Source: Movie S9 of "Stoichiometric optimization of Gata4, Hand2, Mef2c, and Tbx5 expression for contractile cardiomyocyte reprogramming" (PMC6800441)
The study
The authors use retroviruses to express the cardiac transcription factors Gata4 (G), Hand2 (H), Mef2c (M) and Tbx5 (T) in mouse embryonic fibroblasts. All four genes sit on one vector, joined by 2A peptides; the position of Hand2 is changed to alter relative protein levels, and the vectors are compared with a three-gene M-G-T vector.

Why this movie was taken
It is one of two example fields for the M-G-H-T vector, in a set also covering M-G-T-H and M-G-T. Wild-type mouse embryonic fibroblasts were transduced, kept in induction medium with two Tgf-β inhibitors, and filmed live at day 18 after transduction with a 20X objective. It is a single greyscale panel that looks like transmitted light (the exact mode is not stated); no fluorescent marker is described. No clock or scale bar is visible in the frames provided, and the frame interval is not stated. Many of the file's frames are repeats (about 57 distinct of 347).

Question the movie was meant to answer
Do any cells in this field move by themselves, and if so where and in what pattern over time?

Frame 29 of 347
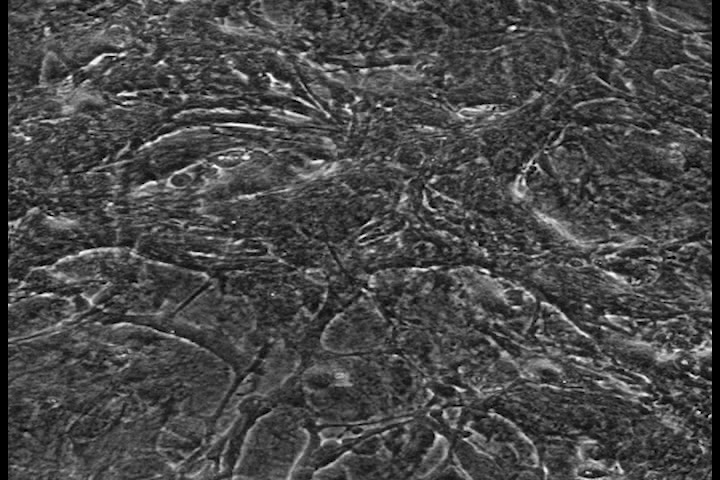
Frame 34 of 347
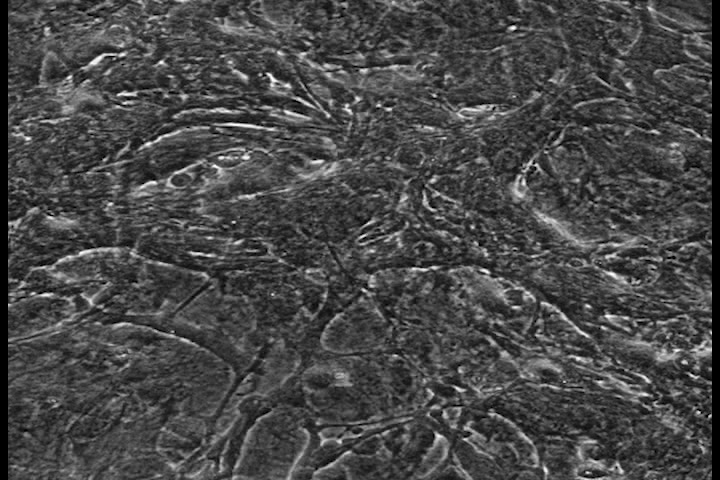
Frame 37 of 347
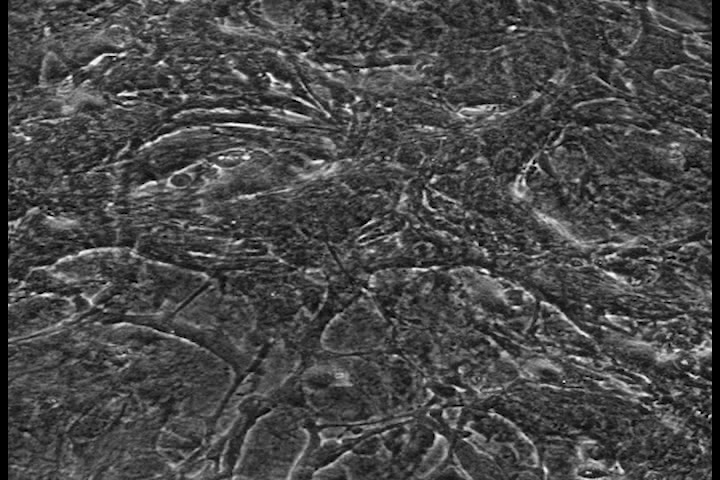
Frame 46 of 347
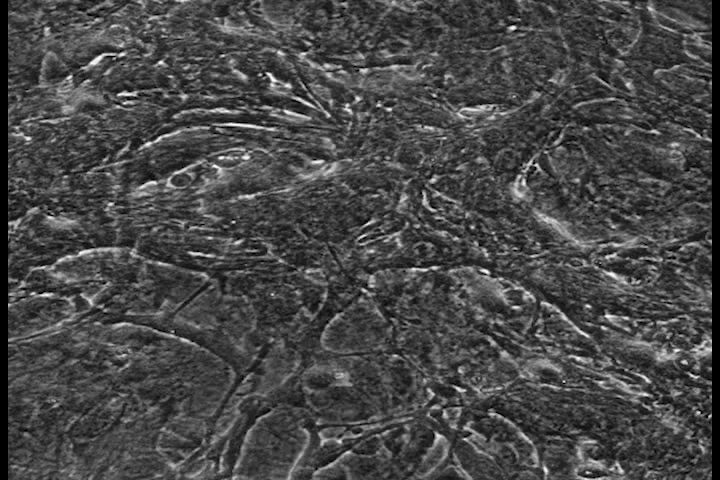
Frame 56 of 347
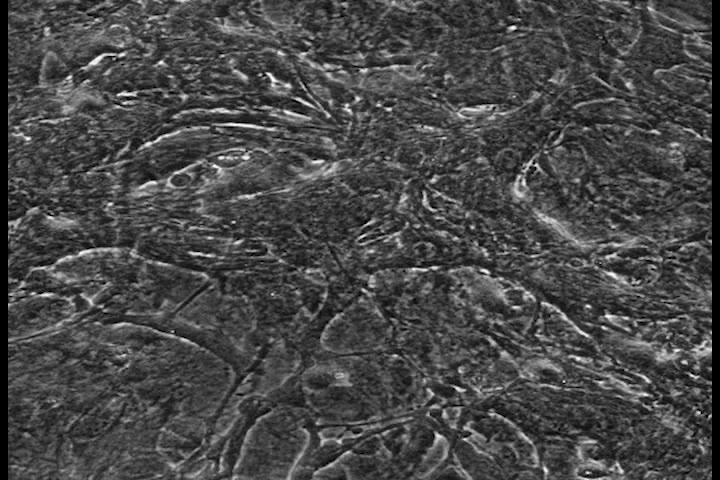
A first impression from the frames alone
Thin processes are tugged four times along the same diagonal among nearly still cells. The notes record pulls at frames 29, 46, 82 and 110, with return after the first two, partial release after the third, and no moment filmed after the fourth. Counted in true moments, the pulls are 2, 4 and 3 moments apart, so they are irregular as sampled. Inference: a contractile cell pulls through slender tethers, either irregularly or with a faster regular beat that sparse sampling makes look irregular. A repeated axis is hard to get from crawling or random jitter, but image edges running along one direction could also bias the measured direction.

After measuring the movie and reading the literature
A cell crossing twitches four times, unevenly
In a dish of mouse fibroblasts being turned into heart-like cells, one small crossing of cell strands twitches along the same diagonal in four of the 13 distinct images; it is most simply one more separately beating spot of the kind the movie was made to show, though which cell pulls and whether its rhythm is irregular were not settled.

Does a small crossing of thin processes in the lower part of this field really twitch, and what does that mean? First the limits. There is no non-transduced control, cardiac marker or force test for this field, the frame interval is unknown, and all evidence is 13 distinct images looped three times.

The twitch is real. The crossing near (430,410) is displaced in 4 of 13 moments, exactly those named by the first reader: 0.42, 0.67, 0.27 and 0.35 pixels, all down-right at 41-68 degrees. Difference images show the same pattern each time. Noise gives at most 0.085 pixels in 200 trials, and imposed shifts in other directions are recovered. The listed refutation fails: 415 patches with the same edge direction stay between -0.11 and 0.07 pixels (1st-99th percentile) against 0.42.

Some measurements qualify this. The resting position wanders by about 0.2 pixels, moment 0 leans weakly the same way, and the release after the third pull is near complete, not partial. Neighbours are still only close by. Of 21 other flow peaks, 3 match or exceed the knot in rms and 4 in largest displacement. Those were not noise-tested singly, and flow axes across the field lean along edges, where flow is poorly constrained.

The simplest explanation, about 80% likely, is a locally contracting induced cardiomyocyte. Each of five other movies opened has at least one site with repeated excursions on one axis; in the Titin-eGFP movie these lie in cells with visible sarcomeres, though brightness change may contribute. The cardiac source at this knot is inferred. So is the idea of passive tethers: compression down-right and stretch up-left fit a pull from one side or a push from the other. No correlation with 14 other sites was found at zero delay, but 13 samples cannot prove independence.

On rhythm, intervals of 2, 4 and 3 moments fit no strictly regular beat, aliased ones included, if sampling is even and every label is right. One relabelled moment rescues a regular beat, and the wandering baseline makes such an error plausible. Irregularity is favoured only weakly, about 55%.

The paper already presents this movie as spontaneously beating cells and counts beating loci in Figure 3D. Varied firing of single iCMs, synchronous iCM groups and irregular intervals in young mouse heart-cell cultures are known. What is left as new is the measured motion of one locus, which is of low interest. Fast recording beside a non-transduced control would settle rhythm and source.

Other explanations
1. Regular beat seen through sparse sampling: about 45% (a question of rhythm, compatible with the iCM source). For: 1 relabelled moment gives periods of about 2.2-2.3 or 3.6 moments, and about 3.0 is allowed if moments 0 and 6 are skipped and one further error accepted; the resting level wanders. Against: the exact pattern fails.
2. Noise, compression or edge-direction bias: <2%. Against: null maximum 0.085 px in 200 draws, imposed shifts recovered, 415 same-edge patches silent. For: field-wide flow axes do lean along edges, which matters for other sites but not for the knot.
3. Drift, stage knock or focus change: <2%. Global motion is <=0.03 px and the pull is local.
4. Fibroblast fluctuation, crawling or other non-cardiac motion: about 15%. For: fibroblasts show small fluctuating motion (PMC7644077), the resting level wanders by about 0.2 px, and no fibroblast-only control exists. Against: return between consecutive samples, 4 pulls on one axis, and a movie chosen by the authors to show beating.
5. The strands contract themselves instead of being pulled: about even odds with the tether reading; not separable here.

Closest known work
Nearest: PMC6800441 (source, opened): same cells and movie, beating loci counted. Left as new: only the displacement, axis and sample timing of one locus.
PMC3935923 (opened): iCMs from mouse embryonic fibroblasts beat from day 11, with groups in unison at day 18. Same kind of beating; here no synchrony was detected at zero delay, on 13 samples.
PMC4579788 (opened): spontaneous action potentials of varied frequency and shape in single beating iCMs, A83-01 (a Tgf-beta inhibitor) included. Makes varied beating expected; no motion maps in the passages read.
PMC9541716 (opened): inter-beat intervals fluctuate irregularly in neonatal or fetal mouse ventricular cultures. Same irregularity, other cells, electrical recording.
PMC7644077 (opened): video analysis of small rhythmic cell motion and motion induced in surroundings; fibroblasts, no iCMs.
PMC4632504 (opened): cardiomyocyte-fibroblast co-cultures beat more slowly as fibroblasts increase, with wavefronts breaking up; no single strands in the passages read.
PMC6482135 (opened): counts of beating loci in GHMT iCMs; no timing in the passages read.

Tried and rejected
Tile phase correlation failed on a library argument; gradient-based flow, checked with a known shift, replaced it. Noise and edge bias at the knot were tested and rejected. A shared rhythm at zero delay was tested against 14 sites and not found; mean |r| between sites in S7, S10, S11 and S14 is 0.18-0.25, which for so few samples is about what chance gives and cannot prove independence. Regular and aliased beats do not fit all labels but survive one relabelling. The first S11 result pooled two copies of the loop offset from one another and was invalid; redone per copy. S21 is qualitative only. Locating the force source by divergence was inconclusive. An earlier statement that many sites move as much as or more than the knot was too wide and is narrowed to 3 of 21 by rms and 4 of 21 by largest displacement.

